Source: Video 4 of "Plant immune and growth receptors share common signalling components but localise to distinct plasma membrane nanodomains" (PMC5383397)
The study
The authors use live-cell imaging, particle tracking and co-localisation analysis to examine how two plant receptor kinases are organised in the plasma membrane of leaf epidermal cells. FLS2 detects the bacterial flagellin peptide flg22 and starts immune signalling; BRI1 binds brassinosteroid hormones and controls growth. Both pathways use some of the same downstream components.

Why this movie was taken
To follow both receptors over time in the same cell. A Nicotiana benthamiana leaf epidermal cell transiently co-expresses BRI1-GFP (green) and FLS2-mCherry (magenta); overlap would appear whitish. No ligand treatment is mentioned. A companion movie shows FLS2 carrying both tags as a control. Imaging is by variable angle epifluorescence microscopy, a TIRF-related method that shows the membrane and the region close to it. The paper says its time series were processed with a spot-enhancing filter. Single merged panel; 0.25 s per channel, so about 0.5 s per two-colour frame; printed clock 0 to 99 s. Scale bar 5 µm.

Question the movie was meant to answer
How are the two receptors distributed relative to each other in the membrane, and how does each signal behave over time?

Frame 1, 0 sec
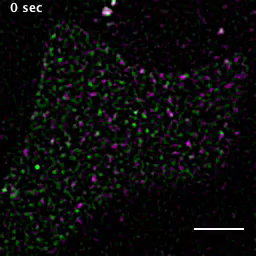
The plasma membrane of one leaf epidermal cell is displaying two receptor kinases with different jobs. BRI1 binds brassinosteroid outside the cell and promotes growth; FLS2 binds bacterial flg22 and starts immune signalling. From other work, both use SERK co-receptors such as BAK1 and cytoplasmic kinases such as BIK1 and BSKs, yet their outputs stay distinct. Holding each receptor in its own nanoscale patch of membrane could help keep them so, and the movie asks whether such patches are separate and how long they last. With no ligand treatment mentioned, this is probably close to the resting state, although transient expression may crowd the membrane.

Both receptors are already spread across the cell's outer face as hundreds of small puncta, though the spot-enhancing filter suppresses any diffuse receptor pool. Most puncta carry mainly BRI1-GFP or mainly FLS2-mCherry, often as close neighbours; a minority carry both. Spots a few hundred nanometres wide are near the optical limit, so the true clusters may be smaller, and overlap need not mean physical contact. The few large double-positive bodies, mostly beyond the main membrane footprint, could be endomembrane compartments or autofluorescence. One frame cannot show whether any punctum is stable.

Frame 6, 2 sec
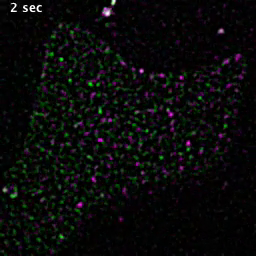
Both receptors hold their brighter clusters nearly in place, the first evidence that these are patches lasting at least seconds. Several strong FLS2-mCherry puncta and some BRI1-GFP puncta persist within a fraction of a micrometre of their starting positions. Receptors diffusing freely would probably have spread over this time; the cell wall, cytoskeleton or local lipids could be restraining them, but the movie does not test which. Fainter puncta change from frame to frame and cannot be followed reliably, partly because of filtered noise.

Some clusters do turn over: one bright BRI1 punctum near the cell's edge is lost within about a second, while an FLS2 punctum appears mid-cell and stays. Dispersal or assembly, vesicle traffic, or movement in depth could each explain this. Elsewhere, a BRI1 punctum brightens beside a stable FLS2 punctum, and the two stay about half a micrometre apart without merging. Because both are nearly stationary, the delay between channels cannot easily explain their separation.

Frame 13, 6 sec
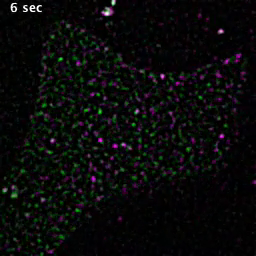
Individual FLS2 and BRI1 clusters are now turning over at separate times, even when they are close neighbours. The FLS2-mCherry punctum I called stable beside a BRI1-GFP punctum dims at about 4 s and is lost by 5 s, while its BRI1 neighbour stays, though dimmer. Loss of one without the other suggests the pair was not a single shared assembly. The cause could be dispersal, endocytosis, bleaching or a small shift in depth.

Lifetimes vary within each receptor. Two strong FLS2 puncta and several BRI1 puncta persist in place, whereas another FLS2 cluster and one bright BRI1 cluster fade by about 5 s. Meanwhile, FLS2 signal builds over a second or two at a pair of mid-cell sites, then holds still, consistent with local assembly or arrival from below.

Separation is not absolute: one punctum carrying both receptors keeps its position for over two seconds, so this overlap is more than flicker, though still no proof of binding.

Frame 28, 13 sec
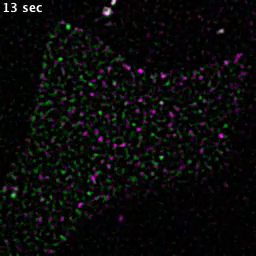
Both receptors continue to be held at fixed sites while other clusters around them turn over, so the membrane keeps a long-lived subset for each. The mid-cell FLS2-mCherry pair that built up before 6 s is still there, closely spaced and unmerged, as are several strong FLS2 and BRI1-GFP puncta. Holding position for some seven seconds strengthens the case for confinement, without identifying the restraint.

Signal at one site can also dip and recover: two FLS2 puncta dim around 8 s and are bright again by 10 s, while another near the cell margin stays strong, so a whole-field focus change is unlikely. Changing receptor number, local depth or noise could explain this, and some earlier "losses" may have been temporary dips.

New sites arise independently. BRI1 strengthens at one cell corner by 8 s and FLS2 appears at two others by 10–11 s, all persisting, whereas another BRI1 punctum lasts only from about 8 to 10 s. Most bright puncta still carry mainly one receptor.

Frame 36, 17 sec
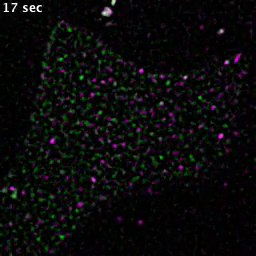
FLS2 is regathering at a spot it had left a few seconds earlier, while core sites of both receptors stay fixed. Toward the side of the cell, an FLS2-mCherry punctum climbs from faint at 15 s to among the brightest by 17 s without visibly sliding in. The spot is not new: a punctum carrying both receptors sat there until about 13 s and then dimmed, and FLS2 returns to within about 0.1 µm of it, this time with little BRI1. That fits receptors regathering, or being delivered as a group, at a place that can hold them; a vesicle docking there would look the same. BRI1-GFP also strengthens at a separate site by 17 s.

A bright FLS2 punctum at the concave margin falls sharply between 14 and 15 s and has gone by 17 s. Two others mid-cell dim around 15 s and at least partly recover by 16–17 s, while those near opposite margins stay strong. A local change in depth could contribute, so dimming alone is weak evidence of internalisation.

The closely spaced FLS2 pair has now lasted over ten seconds, and a double-positive punctum elsewhere also holds its place: both separation and overlap can be stable.

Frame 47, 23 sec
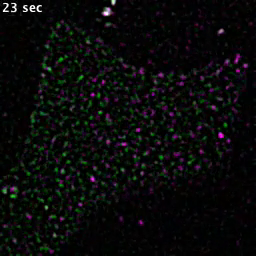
The FLS2 that regathered near the cell's side disperses again within about a second, while the long-lived cores of both receptors stay put. That FLS2-mCherry punctum dims at 18 s and is down to a weak remnant by 19 s, still at the same spot. A compartment simply passing by would be unlikely to hit a spot that already held receptors and to leave signal behind; a docked vesicle departing, internalisation or dispersal of part of the cluster all remain possible.

Another FLS2 punctum behaves differently: it is distinct mid-cell by 18 s, stays within a fraction of a micrometre until about 21 s, then is lost. It was probably held at one site for a few seconds.

The closely spaced FLS2 pair survives to about 22 s, but one member has dimmed by 23 s, so neighbouring clusters of the same receptor also change separately. Strong FLS2 puncta near opposite margins and several BRI1-GFP puncta keep their places. Overlap can be transient: a double-positive punctum stands out only from about 18 to 20 s.

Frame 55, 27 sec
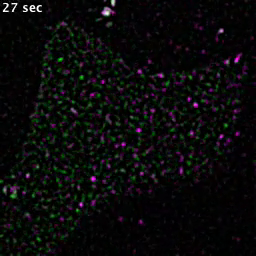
Even a long-lived FLS2 site can lose much of its signal while its neighbours hold on. The strong FLS2-mCherry punctum near the side of the cell, one of my long-lived cores, is at its brightest at 24–25 s, then fades by more than a third by 27 s without leaving its place. A BRI1-GFP punctum about a micrometre away remains, and the FLS2 core near the opposite margin stays bright, so bleaching or a focus change across the field is unlikely. FLS2 may have partly dispersed or been internalised, or part of the site may have moved deeper.

New FLS2 sites keep arising: one forms by 24 s and brightens at 25 s, then a second appears beside it by 26 s. Both persist at 27 s, so the second is probably a separate arrival, though splitting is possible.

BRI1 sites also differ in lifetime: a bright mid-cell punctum is lost between 25 and 26 s, while two toward the cell's narrow corner hold their positions.

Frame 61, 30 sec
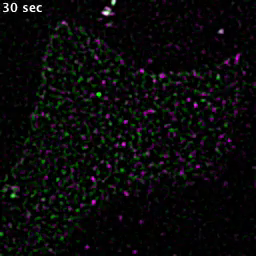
BRI1 can gather strongly beside FLS2 without drawing FLS2 in. A BRI1-GFP punctum brightens steeply at 28 s, about 0.6 µm from an established FLS2-mCherry punctum, becomes the brightest BRI1 site on the cell by 29 s and holds its place to 30 s, while the FLS2 neighbour fades. Fainter BRI1 had flickered at the same spot over the preceding few seconds, so this looks like filling of an existing site. The rise takes about a second with no visible sliding, so receptors were probably delivered as a group or arrived on a compartment docking under the membrane; rapid local clustering is also possible.

The two BRI1 sites toward the narrow corner, which I had seen holding position, now weaken at different times, one by about 28 s and the other after 29 s.

A strong mid-cell FLS2 site dims, recovers by 28 s and fades again by 30 s, while a nearby FLS2 punctum stays bright throughout. Such local fluctuation fits changing receptor number or depth better than steady bleaching, and a brief dip still cannot be read as internalisation.

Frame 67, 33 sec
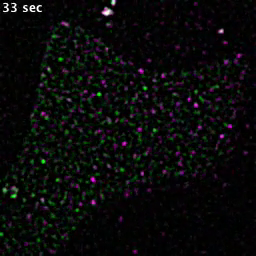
BRI1 and FLS2 now occupy adjoining sites whose signals vary independently. The recently brightened BRI1-GFP punctum stays bright and fixed to 33 s, now at least four seconds after becoming prominent, so a brief pass by a moving compartment is less likely, though a docked one is possible. Its FLS2-mCherry neighbour, faint at 30 s, recovers between about 31 and 32 s, then fades again by 33 s. The two signals stay side by side without merging, which argues against one evenly mixed assembly, while receptor exchange, local depth or noise could explain the FLS2 fluctuation.

Elsewhere, one mid-cell FLS2 punctum disappears by late in the 31st second while a nearby one persists. BRI1 strengthens at two separate sites along the cell's side from about 31 s and remains there, consistent with continuing local delivery or clustering.

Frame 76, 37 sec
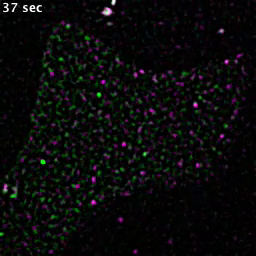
Both receptors keep long-lived sites while other clusters of the same receptor are lost or replaced. One bright mid-cell BRI1-GFP punctum holds its position, and another, near the cell's long edge, dips around 34 s and is among the brightest by 36 s. Over the same interval one BRI1 punctum fades by 35 s; a second, bright from 33 s, is lost between 36 and 37 s. A third strengthens from about 35.5 s some 2.6 µm from it, and the two are visible together for about a second. The same cluster therefore did not jump from one place to the other; separate assembly or trafficking fits better.

FLS2-mCherry behaves similarly: several strong puncta stay fixed, while a new one near the lower margin is distinct by 36 s and persists. Toward the far side, an FLS2 punctum disappears but its close BRI1 neighbour remains, again suggesting that adjoining receptors are not one unit. Mixed gains and losses argue against bleaching or a whole-field focus change as the sole cause.

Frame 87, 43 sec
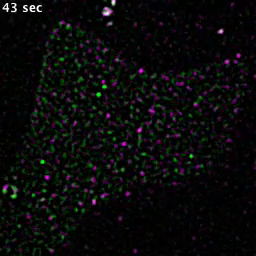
BRI1 is gathering at a new site among established clusters without mixing with either neighbour. A BRI1-GFP punctum, absent at 39 s, rises from 39.5 s and is bright by 41 s, squeezed between the long-lived mid-cell BRI1 punctum and an FLS2-mCherry punctum about 0.6 µm away. All three stay separate to 43 s: the older BRI1 site stays bright, and the FLS2 site dims around 40–41 s, then partly recovers. Nothing visibly splits off or slides in, so the new BRI1 cluster probably came from below or formed locally from unresolved receptors.

FLS2 sites arise with different lifetimes. One, mid-cell, builds from about 39 s and persists, as does another near the second bright BRI1 punctum from 41 s. A third is prominent only from 38 to 40 s, while the bright FLS2 site beside it weakens from 40 s on. A BRI1 punctum is likewise lost by 39 s. Because the two bright BRI1 sites hold throughout, these losses are local, though trafficking, dispersal and small depth changes remain indistinguishable.

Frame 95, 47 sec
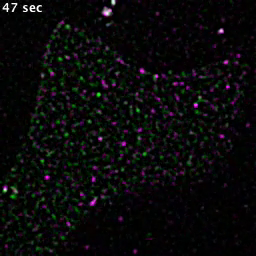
BRI1 dims at three prominent clusters almost together, while FLS2 largely keeps its sites. At 44–45 s the BRI1-GFP punctum squeezed between its neighbours disappears after about four seconds, the one near the cell's long edge collapses and only partly returns by 46 s, and a third near the lower margin, prominent only since 43 s, is lost. The older mid-cell BRI1 punctum stays bright, so bleaching or defocus across the whole field is unlikely. The near-coincidence may be chance; dispersal, internalisation or small local depth changes remain possible. At the same moment BRI1 flashes at another mid-cell spot for about a second.

The FLS2-mCherry punctum about 0.6 µm from the vanished BRI1 cluster stays visible throughout, again showing that adjoining receptors are not lost as a unit. Another mid-cell FLS2 site remains fixed, while one nearby dips around 44–45 s and partly recovers.

FLS2 also strengthens at an established site toward the far side and appears at a nearby one that persists. At the lower margin, its signal brightens and elongates by 46–47 s, probably from close clusters or a compartment beneath the membrane.

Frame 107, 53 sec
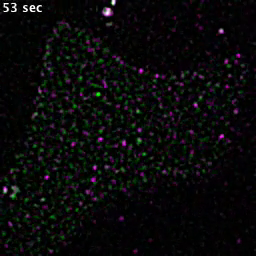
BRI1 now flashes twice at one spot within a few seconds, while other sites of both receptors hold for the whole interval. The mid-cell BRI1-GFP punctum that survived the dimming near 44 s stays bright and fixed to 53 s. A second BRI1 site becomes equally bright at about 48 s and falls to weak signal by 49 s. It lies exactly where BRI1 flashed at about 45 s, so a compartment passing at random is unlikely; repeated clustering or docking at one membrane spot, or blinking of a few fluorophores held there, fits better.

FLS2-mCherry shows the same range. Two strong mid-cell puncta persist, and a weaker site below them strengthens by 49 s and remains to 53 s, close to another that dips at 49 s and recovers. Elsewhere, an FLS2 punctum is prominent from about 48 to 51 s, then lost. The elongated signal at the lower margin shrinks at 48 s and is gone by 49 s while a smaller neighbour remains, favouring a transient compartment or cluster over a lasting assembly. Throughout, the strongest BRI1 and FLS2 sites stay largely separate.

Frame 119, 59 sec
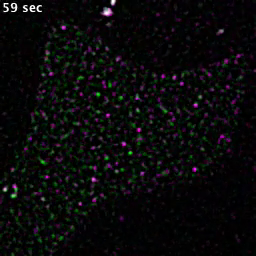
BRI1 and FLS2 again gain and lose sites separately, with BRI1 regathering at an old spot near the lower margin. A BRI1-GFP punctum brightens there by 54 s, stays in place, dims by 58 s and is gone by 59 s. It is the spot BRI1 held briefly at 43–44 s, matched to about 0.1 µm, so this place seems able to capture BRI1 more than once. FLS2-mCherry over a micrometre away, in one or two close puncta, ends as a strong spot; at that distance it is a neighbour rather than a partner. Dispersal, internalisation or a docked compartment leaving could explain the BRI1 loss; bleaching or defocus across the field could not, as the older mid-cell BRI1 punctum holds.

BRI1 then gathers mid-cell by 57 s, near a weaker BRI1 site, and persists as that neighbour fades. Transfer between the two is possible, but both coexist at 57 s and no sliding is seen. The long-lived FLS2 punctum nearby stays separate.

FLS2 behaves likewise: a strong site at the concave margin, held for most of the movie so far, is lost at about 54 s, while another mid-cell builds from 54 to 56 s and remains to 59 s.

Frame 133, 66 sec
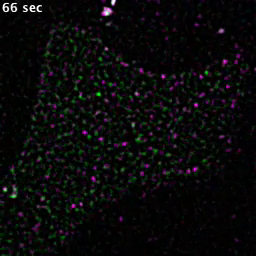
BRI1 is returning to spots it held before, besides settling at a new one. A BRI1-GFP punctum strengthens near the cell's concave margin by 61 s and stays fixed to 66 s, so it was probably held there rather than carried past. BRI1 also regains the site near the long edge, dim since the 44 s losses, peaking at about 60 s and again briefly at 63 s. Near the lower margin it builds from 60.5 s, peaks around 62 s and fades by about 64 s, at the same spot that emptied at 59 s. Such returns fit fixed places that regather receptor or dock compartments better than compartments passing at random.

The mid-cell BRI1 site that gathered by 57 s dips at 61 s, recovers by 62 s, then is lost by 65 s. The older BRI1 punctum stays bright throughout, arguing against field-wide bleaching or defocus.

FLS2 also turns over locally: one bright FLS2-mCherry punctum is lost around 62 s, while a close FLS2 neighbour persists. Two other mid-cell FLS2 puncta become clear by about 62 s and remain. A weak BRI1 punctum beside one is visible at 63 and 66 s but stays offset, so the sites adjoin without visibly mixing.

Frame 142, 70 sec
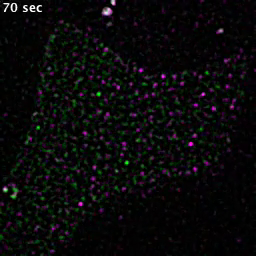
BRI1 and FLS2 gather at separate sites again, and FLS2 refills a place it had left. At the concave margin, the FLS2-mCherry site lost at about 54 s returns at 66–67 s, at the same spot to within 0.1 µm, and stays bright; some local feature probably marks it, or receptors are delivered there repeatedly. Mid-cell, another FLS2 punctum first stands out at 69 s and is among the brightest by 70 s, while an older FLS2 site to one side fades. One BRI1-GFP punctum emerges by 69 s near the cell's long edge and stays; another appears mid-cell only at the very end, within about a second. No incoming track is seen, so group delivery or a compartment nearing the membrane is plausible, as is rapid local clustering.

Of two close FLS2 puncta near the lower margin, one is lost by 67 s while the other persists. Merging is possible, but the survivor does not visibly shift.

Overlap is brief at one site: a double-positive punctum stands out around 67 s, looks mainly FLS2 by 68 s, then fades. The BRI1 punctum at the concave margin has now lasted about nine seconds, and the older mid-cell one also holds, supporting lasting confinement.

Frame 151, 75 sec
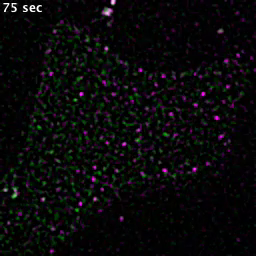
BRI1 now loses its longest-held site, showing that even lasting confinement can end within seconds. The older mid-cell BRI1-GFP punctum, bright and fixed for about 43 s since it filled at 28 s, starts to fade after 70 s and is gone by 73 s. The newer mid-cell one and the one at the concave margin are still visible at 72 s and also gone by 73 s, with no recovery by 75 s. Another BRI1 site brightens at 73 s and fades after 74 s, and FLS2 signal across the cell does not fall, so a complete loss of focus is unlikely. The cell's overall BRI1-GFP signal slips by only about 4% around 70–72 s, too little to erase these clusters. A small local depth change, dispersal or internalisation remain possible.

FLS2-mCherry keeps several sites while changing others. A punctum in the same mid-cell region brightens from about 71 s and outlasts the older BRI1 site. One strong mid-cell FLS2 site dims at 72 s and is lost by 73 s. Another vanishes as a bright one appears about a micrometre away at 72 s, then stays fixed: a short hop between confining sites is possible, as is separate loss and arrival.

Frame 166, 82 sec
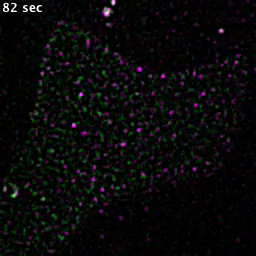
FLS2 keeps several sites throughout this interval while individual clusters are lost or appear abruptly. Two strong mid-cell FLS2-mCherry puncta hold their positions to 82 s, but one toward the far side is bright at 76 s and lost by 77 s. Another near the lower margin stays bright to 80 s, then falls to about half by 81 s. These staggered losses fit local dispersal, internalisation or depth change better than a field-wide cause. An FLS2 site at the concave margin dips around 77 s and recovers by 80 s.

One FLS2 punctum is absent at 81 s and among the brightest at 82 s. FLS2 stood at that spot around 77 s and had left by 78 s, so the site is probably being revisited.

BRI1 forms no comparably strong, lasting cluster after its earlier losses: one mid-cell BRI1-GFP punctum is gone by 76 s and another by 79 s. Bright BRI1 puncta have fallen from about 21 per frame at the start to roughly a dozen. The cell's overall GFP signal has meanwhile slipped by about 15%, probably bleaching, and this accounts for only part of the drop; fewer clustered receptors is a reasonable reading of the rest.

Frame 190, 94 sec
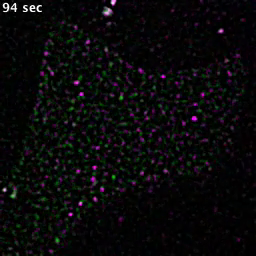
BRI1 is again forming a cluster that lasts, after having no strong, lasting one in the previous interval. A mid-cell BRI1-GFP punctum is clear by 86 s, holds its position and is still visible at 94 s, at least eight seconds later. It is weaker than the cluster lost near 73 s, as continued slow GFP bleaching would favour, but its arrival shows that BRI1 can still gather and be held. A second BRI1 punctum stands out near the lower margin only at 94 s.

FLS2 forms a lasting site over the same period but elsewhere: an FLS2-mCherry punctum appears between 84 and 86 s, stays fixed and is among the brightest by 94 s. Another FLS2 punctum is bright only around 84 s, better fitting a passing compartment or brief cluster. A nearby FLS2 site survives it but is lost between 92 and 93 s. That site is one of the closely spaced pair that built up near 3 s, so FLS2 was held there within about 0.2 µm for nearly 90 s before leaving. FLS2 sites at the concave and lower margins persist, so dispersal, internalisation or a local depth change probably explains that loss.

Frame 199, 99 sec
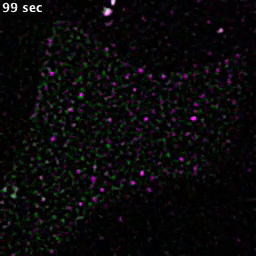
Both receptors end the movie as they began: some sites hold while others turn over, mostly separately. BRI1 loses its recent clusters in sequence: the BRI1-GFP punctum near the lower margin weakens from 95 s and fades out by about 97 s, and the lasting mid-cell one dims from 97 s and is gone at 99 s. FLS2 loses local sites too. One FLS2-mCherry punctum falls by half at 95 s and is gone by 97 s while its FLS2 neighbour about a micrometre away persists, and signal near the lower margin fades between 95 and 97 s. The brightest FLS2 site never dims, so these losses are probably local dispersal, internalisation or depth changes.

FLS2 also strengthens at one lower-margin site from about 97 s and at two sites further in by 98–99 s, too late to judge whether they are held. Weak BRI1 signal lies against the persistent FLS2 punctum at the very end, slightly offset and barely above the faint BRI1 mesh around it. It could be adjoining patches or chance, and does not show that the receptors bind.

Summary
BRI1 and FLS2 are receptor kinases in the same plasma membrane. Their growth and immune pathways share some partners, so keeping the receptors in separate nanoscale patches could help keep the outputs distinct. From 0 s, BRI1-GFP and FLS2-mCherry form many small puncta, mostly dominated by one receptor and often adjacent, with a minority carrying both. Some sites hold for tens of seconds: one mid-cell FLS2 cluster from about 3 to 92 s, one BRI1 cluster from 28 to about 72 s. Others last one or a few seconds, and adjoining sites usually change independently. Emptied spots are often refilled: FLS2 leaves a concave-margin site at 54 s and returns at 66 s, and BRI1 occupies one lower-margin spot at 43, 54 and 62 s. After a lull, a weaker BRI1 cluster lasts from 86 s almost to the end; several FLS2 sites remain at 99 s. Fixed holding sites with local turnover fit this best, but delivery, dispersal, internalisation and depth changes were not distinguished. In other work the cell wall restrains FLS2 cluster size and mobility, and actin and microtubules restrain its mobility (PMC6601011).

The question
Partly answered. The receptors occupy largely separate, intermingled puncta throughout. Among the 20 brightest puncta of each channel in a frame, about 8% of FLS2 puncta have BRI1 within about 0.2 µm, against 1% after shifting one image; in the control movie with FLS2 in both channels it is 26%. So bright BRI1 and FLS2 clusters coincide far less than one receptor with two tags, though not never. Video compression couples faint signals between channels, so faint double-positive puncta and the absolute values are unreliable. Independent behaviour is clearest between sites about 0.6 µm apart: at 4–5 s FLS2 is lost beside BRI1, at 28–33 s BRI1 holds while FLS2 fluctuates, and at 44–45 s BRI1 is lost beside FLS2. Filtering hides diffuse receptor, true cluster size and diffusion are not measured, and this is one overexpressing cell.

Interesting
1. Receptors return to the same spots. Of bright puncta arising after 10 s, about 24% for FLS2 and 16% for BRI1 lie within 0.2 µm of an earlier one that had faded, against 2–3% for shifted positions. I am fairly sure of the recurrence, unsure of the cause: lasting membrane anchors, or repeated delivery sites. Single-site photobleaching, single-molecule tracking, and disrupting actin, microtubules or wall attachment would test it.

2. Some clusters switch on or off within about a second without visible sliding, often at an already used spot: BRI1 flashes at one place at 45 and 48 s, and FLS2 flares near 17 s where both receptors had sat until 13 s. Docking vesicles, rapid clustering or blinking fluorophores could do this. My confidence in any one is low. Faster simultaneous imaging with endosomal and clathrin markers, plus a pH-sensitive extracellular tag, could separate them.

3. Three prominent BRI1 clusters dim almost together near 44 s, and three are lost at 72–73 s, while many FLS2 sites remain. Two of the first three sites later brighten again. A shared local trigger is possible, but so is chance. Bright BRI1 puncta fall from about 21 to 12 per frame over the movie, and the slow GFP dimming explains only part of that. My confidence is low. Comparing loss times with randomised tracks in unfiltered data, swapping tags, and adding a membrane-depth marker would test it.

